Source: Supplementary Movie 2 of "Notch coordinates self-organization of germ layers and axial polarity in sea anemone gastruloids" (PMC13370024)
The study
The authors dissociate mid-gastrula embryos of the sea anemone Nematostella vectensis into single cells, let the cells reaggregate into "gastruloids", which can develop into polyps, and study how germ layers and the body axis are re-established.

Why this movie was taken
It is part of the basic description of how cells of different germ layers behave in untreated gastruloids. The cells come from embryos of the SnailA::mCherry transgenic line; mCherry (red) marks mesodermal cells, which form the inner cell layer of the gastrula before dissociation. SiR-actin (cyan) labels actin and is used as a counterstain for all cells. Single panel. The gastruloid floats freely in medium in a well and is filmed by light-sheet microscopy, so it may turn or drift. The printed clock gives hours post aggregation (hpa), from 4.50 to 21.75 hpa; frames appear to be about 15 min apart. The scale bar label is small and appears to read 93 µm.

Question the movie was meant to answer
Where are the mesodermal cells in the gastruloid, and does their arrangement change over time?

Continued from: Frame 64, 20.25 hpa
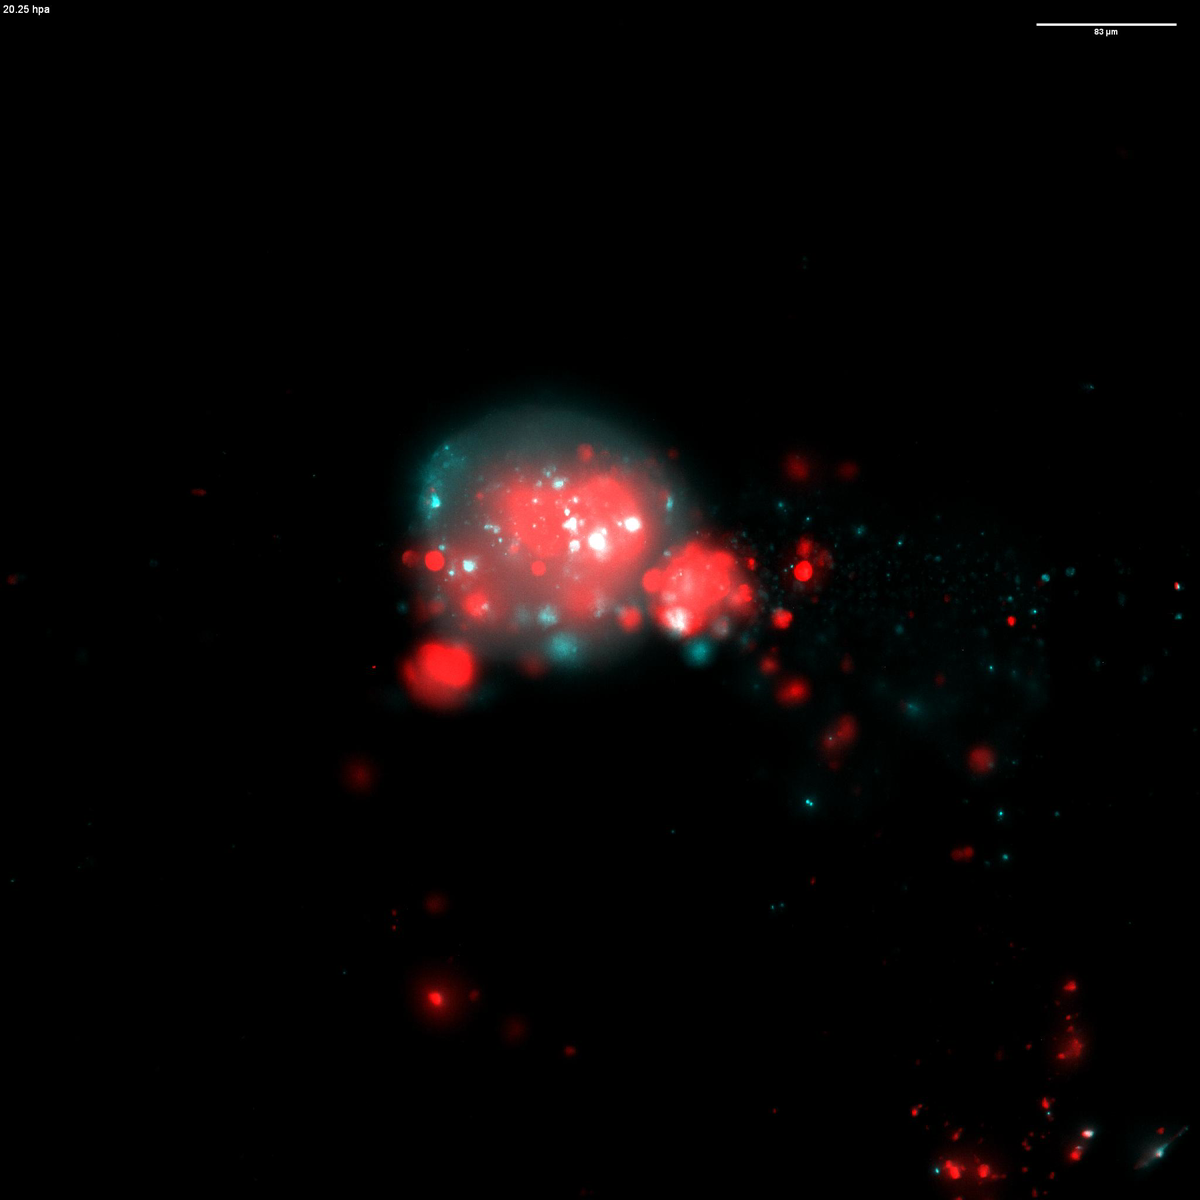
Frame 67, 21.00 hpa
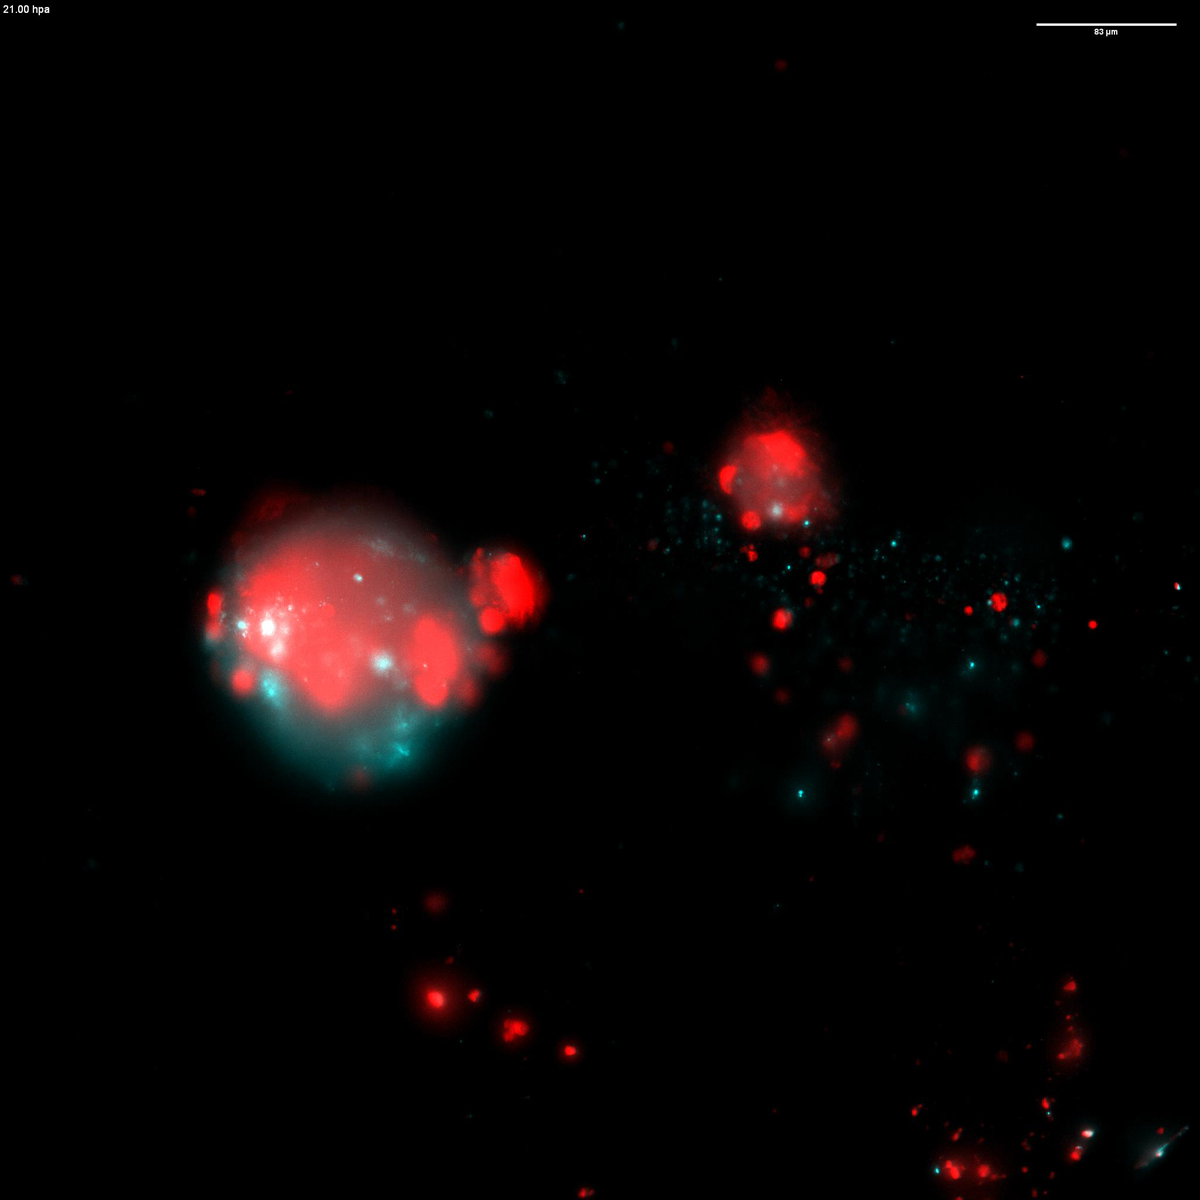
The gastruloid keeps its layered layout through another large turn. It stays near its old position until 20.75 hpa, then travels roughly 140 µm within 15 minutes and reorients by about 140–170°. The mCherry-negative cap, its actin-rich patch, the denser mesoderm and the attached external cluster all end up on roughly opposite sides together, so the tissue moved as a unit. The broad inner mass remains eccentric, close to one flank but still inside a rim.

The detached mesodermal ball leaves the body's side between 20.50 and 20.75 hpa, before the gastruloid travels. A large blurred mCherry-positive body hangs beyond the far margin at 20.75 hpa, probably the ball lifted out of focus, and a similar lumpy ball with an actin spot lies well away at 21.00 hpa. My suggestion of weak re-adhesion now looks unlikely; pushing fits better. Loose mCherry-positive material near the ball is drawn into streaks at 20.50 hpa, moving while one stack was recorded, so local currents, perhaps from the body's cilia, could have carried the ball off.

A sharply bounded mesodermal oval now lies within the outline beside the protruding cluster. It may be part of the external mesoderm rolled over the near surface, or newly flush with it; its sudden appearance favours the roll.

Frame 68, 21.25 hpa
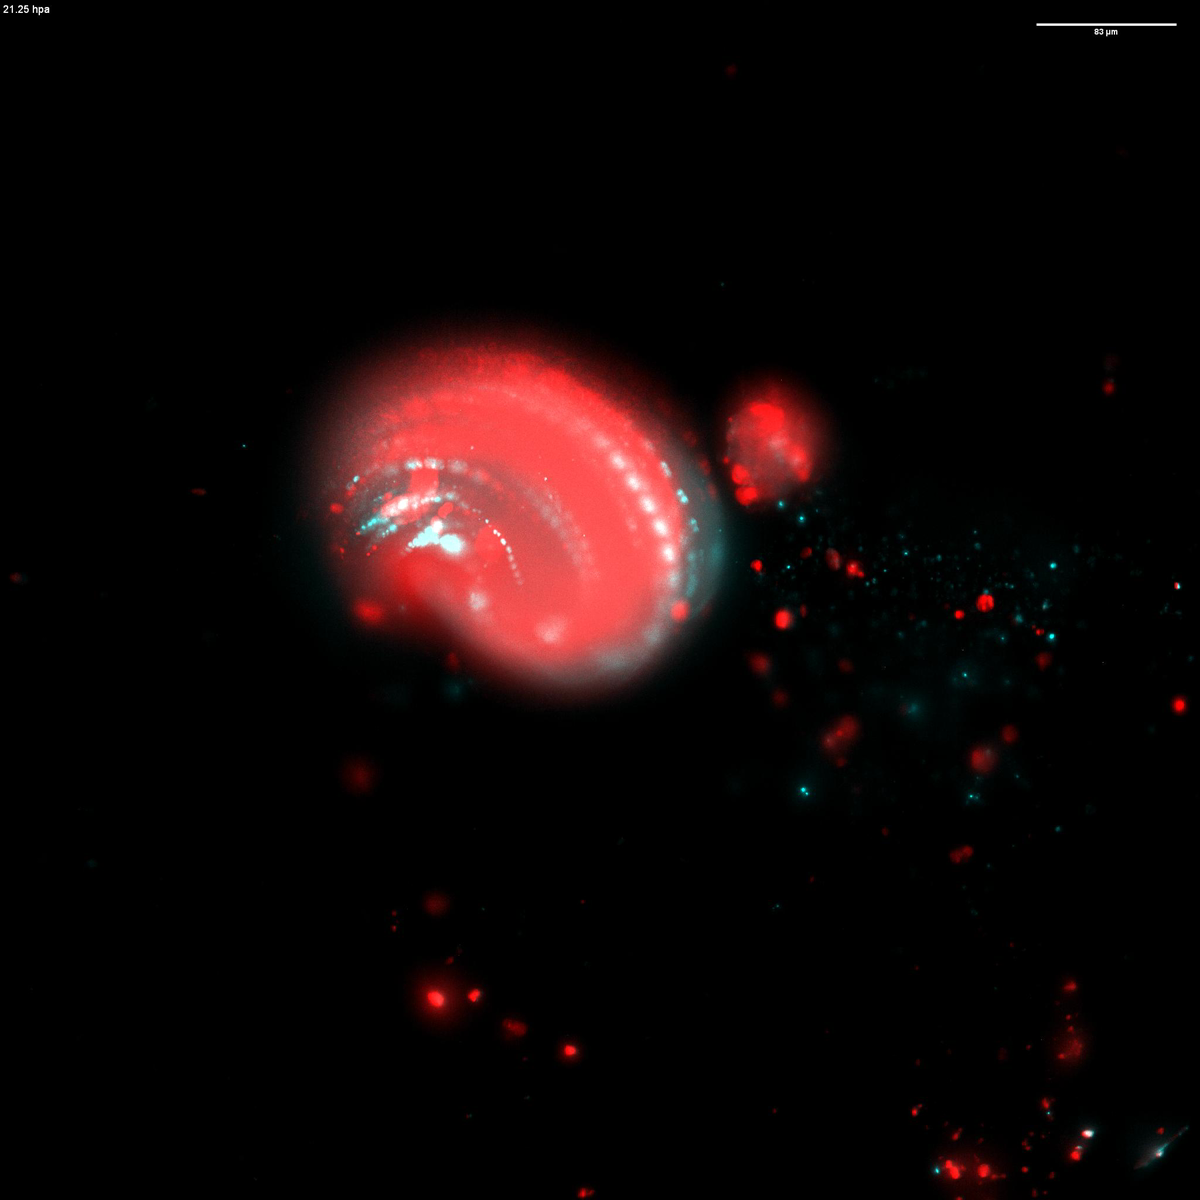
The gastruloid is now swimming or spinning fast enough to move while a single image stack is being collected. Actin-bright spots trace beaded, roughly concentric arcs, probably the same surface cells recorded at successive positions. Spacing is wider on the outer arcs than on the inner ones, as expected if the whole tissue sweeps round as one cohesive body. The detached mesodermal ball stays sharp and shifts only about 20 µm, and most settled cells hold their places, so bulk flow is unlikely. Coordinated ciliary beating by the outer epithelium is the likely motor, as in cnidarian planula larvae, which swim with cilia covering the whole body (PMC13499137), though cilia are not resolved here.

The curved shape and broad mesodermal signal are therefore motion smear, not bending or spreading, and neither enclosure nor the external cluster can be judged here. The rapid movement also revises my timing: earlier abrupt turns need not have taken 15 minutes, and some sudden changes in mesodermal appearance could include the same smearing.

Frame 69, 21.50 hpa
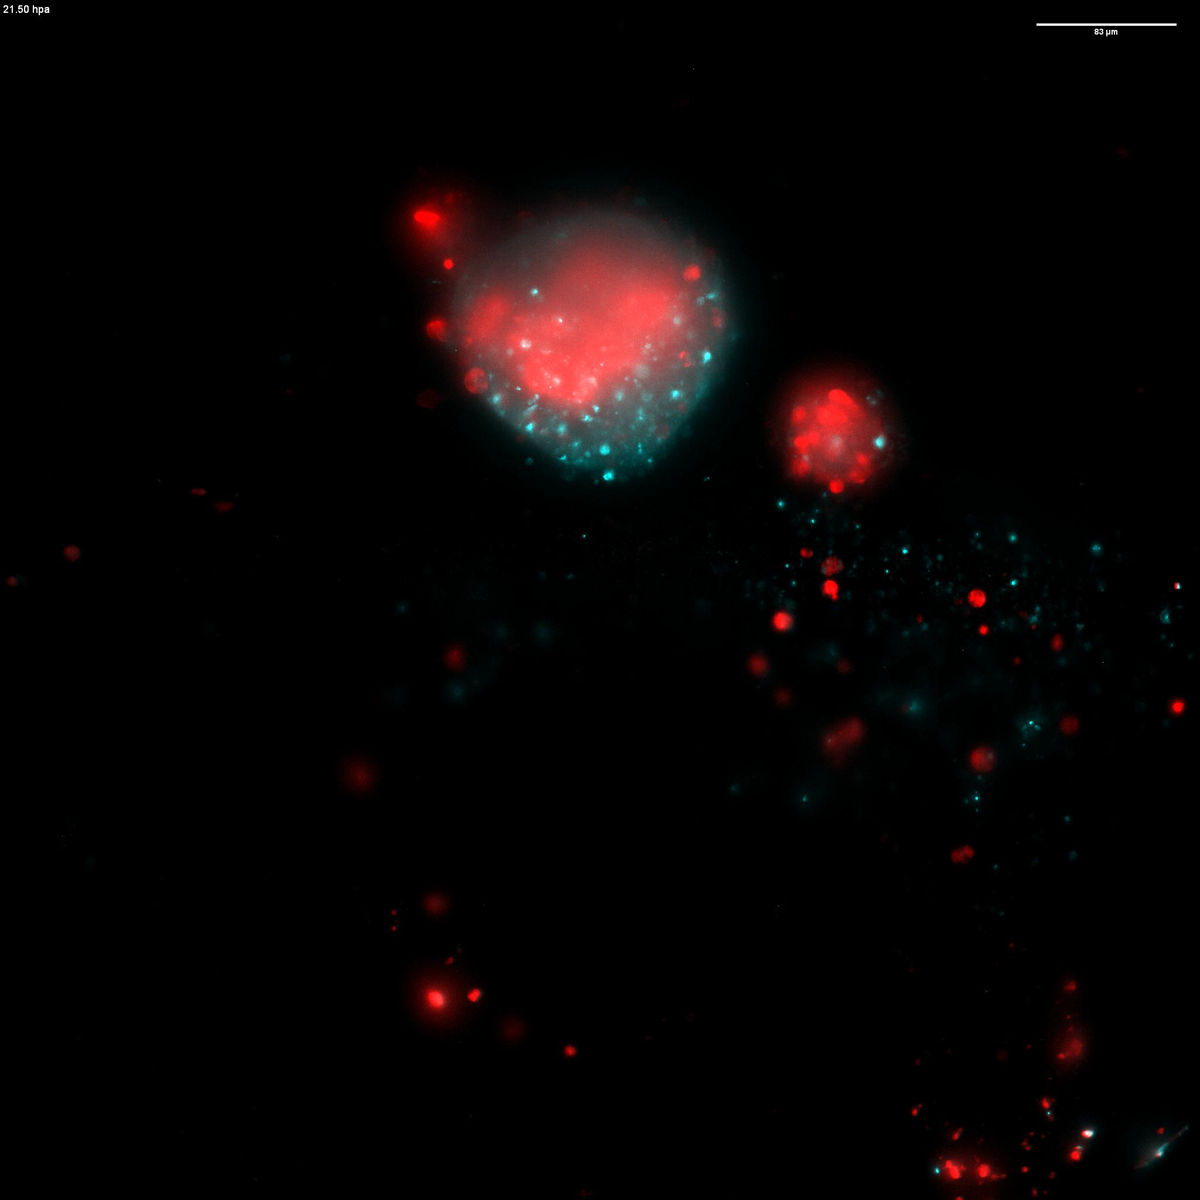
The gastruloid is back in a sharp, nearly round shape with its mesoderm enclosed, which confirms that the curved form at 21.25 hpa was motion smear. It has travelled roughly 100 µm and shows another face, while most settled cells stay put, again consistent with self-propulsion. The inner mesoderm now reads as a notched mass, with two denser arms flanking a paler region. It could be a folded or cup-like inner layer, or just a lumpy mass seen from this angle; no cavity is resolved. An mCherry-negative rim surrounds it, thickest as a cap studded with actin puncta. Some puncta also overlie the mesoderm, supporting a separate, shallower ectodermal layer.

The large external cluster is no longer obvious. A hazy mCherry-positive group with a bright core lies beside the margin, along with several small rounded bodies; it may be that cluster partly out of focus, or the cluster may be hidden behind the body or shed. Incorporation cannot be inferred. The detached ball shifts about 40 µm away and shows a new, lumpy face, so it remains a separate aggregate.

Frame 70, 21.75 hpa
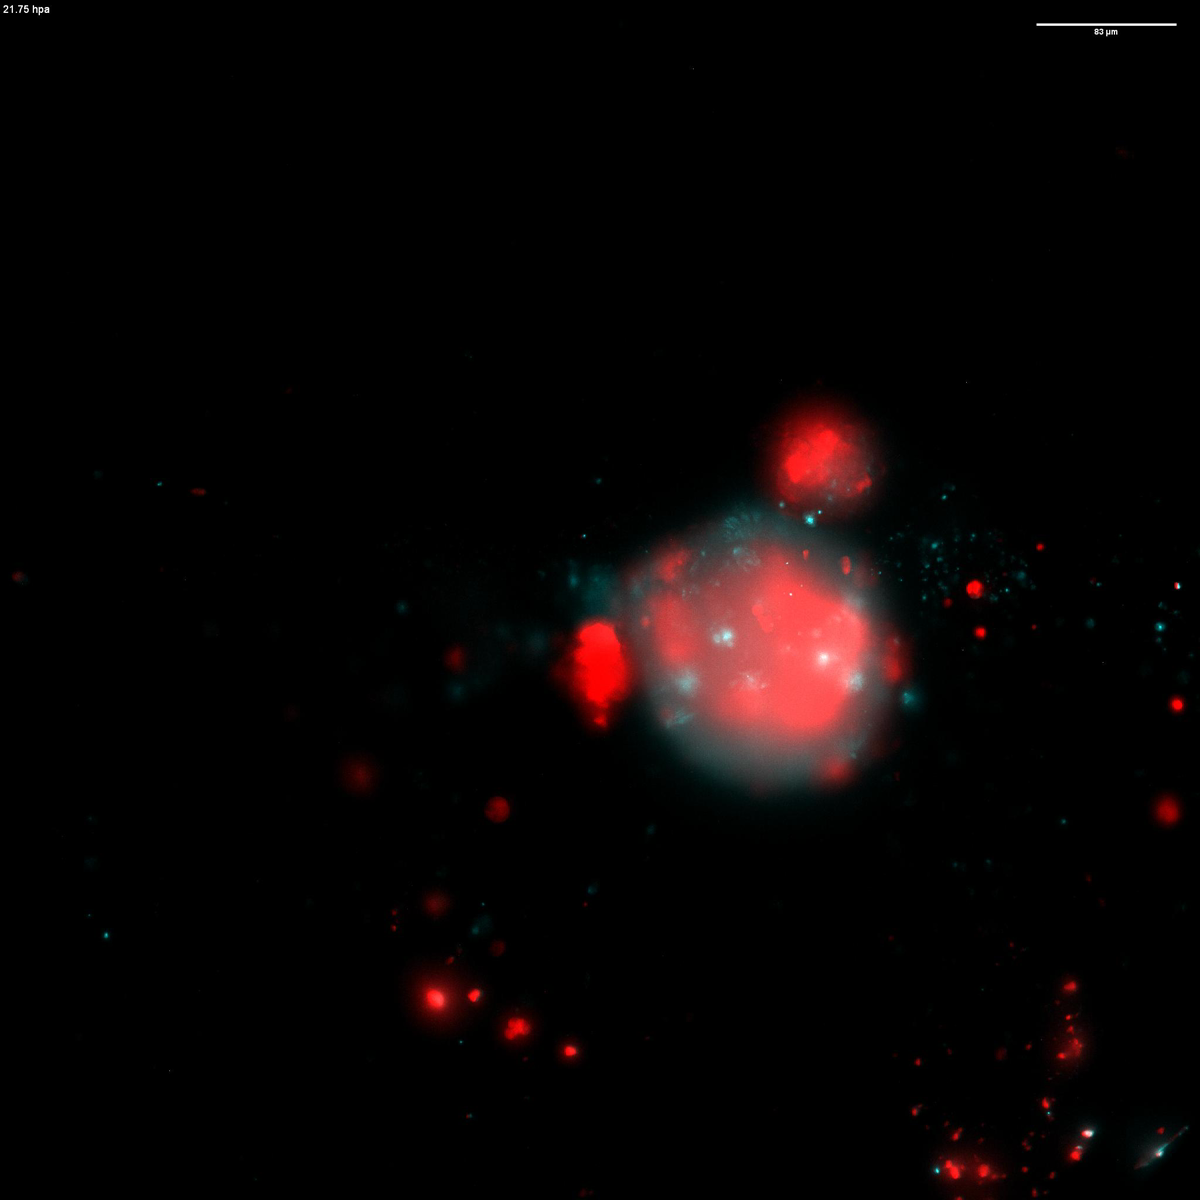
The gastruloid keeps its main mesodermal mass enclosed through another long move, roughly 210 µm, and a turn to a different face. The detached mesodermal ball shifts only about 15–20 µm and distant settled cells hold still, so self-propulsion remains likely; several loose cells along the path disappear, either swept away or hidden beneath the body. The ball lies beside the margin again, but keeps its own outline.

Inside, a dense mesodermal mass lies toward one flank, with a paler region and a smaller patch opposite. Such a two-sided pattern would suit a cup or folded inner layer, but no cavity is resolved. A few actin-rich foci and brush-like surface processes replace the many puncta, probably a different ectodermal face.

A compact, ragged mesodermal cluster again sits against the margin, probably the one lost from view at 21.50 hpa, which makes incorporation unlikely. Since 4.5 hpa, mesoderm has thus gone from peripheral clumps to a largely internal mass, while some cells remain excluded.

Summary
Cells from dissociated *Nematostella* gastrulae, already cohering at 4.5 hpa, rebuild an inside-outside arrangement. mCherry marks mesodermal origin, so its position reports sorting, but its area is not a cell count: mCherry in and around the body rises about threefold while settled debris dims, so living cells may still accumulate reporter. At 4.5 hpa mesodermal cells sit in scattered clumps at or near the surface. By 6–9 hpa they gather into rounded, protruding clusters. The body compacts throughout, its projected area falling about 40% by 15.5 hpa and then holding, partly perhaps through cell loss. Between 9.75 and 12.25 hpa one cluster becomes flush with the margin and then appears rimmed by mCherry-negative tissue, probably ectoderm spreading over it. By 14.5–18.25 hpa a broad mesodermal mass occupies the interior of a nearly round body. Other clusters stay outside, and one detaches after about 16 hpa. From 18.5 hpa the gastruloid moves and turns abruptly, by up to about 210 µm between frames, with motion smear at 21.25 hpa, while settled cells mostly hold still. The outer epithelium is therefore probably ciliated and propelling it. The enclosed mass persists through these turns to the last frame at 22.50 hpa.

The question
The movie answers it partly. The arrangement clearly changes: mesoderm lies in peripheral clumps at 4.5 hpa, in protruding clusters at 8.75 hpa, and mostly within an mCherry-negative rim by 18.25 hpa. Views from several sides between 18.50 and 22.50 hpa keep the main mass off the margin, the best evidence that it is internal. External clusters at 18.25, 20.00, 21.75 and 22.50 hpa show that sorting remains incomplete. The route inside is less certain, because body rolls and focus changes overlap with the key shift, part of which falls within a single 15-minute step near 10 hpa. The frames resolve neither individual cell paths nor a cavity, and this is one gastruloid.

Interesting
First, some mesoderm is excluded: one cluster leaves as a compact ball, and another stays at the margin to the end. Closure of the outer epithelium may end a window for entry, or these cells may be damaged. In another movie of this study, junctional β-catenin networks spread over the gastruloid surface between about 10 and 24 hpa, so closure and exclusion overlap in time. Exclusion is clear; the cause is a guess. Death markers, and adding labelled mesoderm before and after closure, would test it.

Second, mesoderm clusters before one cluster appears enclosed, suggesting that like-to-like cohesion precedes engulfment. I am moderately sure of this order; another movie of the study, with a different mesodermal reporter, also shows many small patches giving way to a few large ones. Dense three-dimensional tracking, with cadherin or myosin perturbation, could separate adhesion from contractility and active ectodermal spreading.

Third, the body drifts and turns before about 7.25 hpa, by up to 50 µm and 65° between frames, is quiet for about 11 hours, then displaces itself strongly from 18.5 hpa. Ciliary beating may become strong or coordinated after the layers form, perhaps reflecting shared epithelial polarity; the early movement could be passive. The movement is clear, but cilia are not seen. Fast imaging of cilia, flow beads and a dynein inhibitor would test the motor; planar polarity knockdown would test coordination.

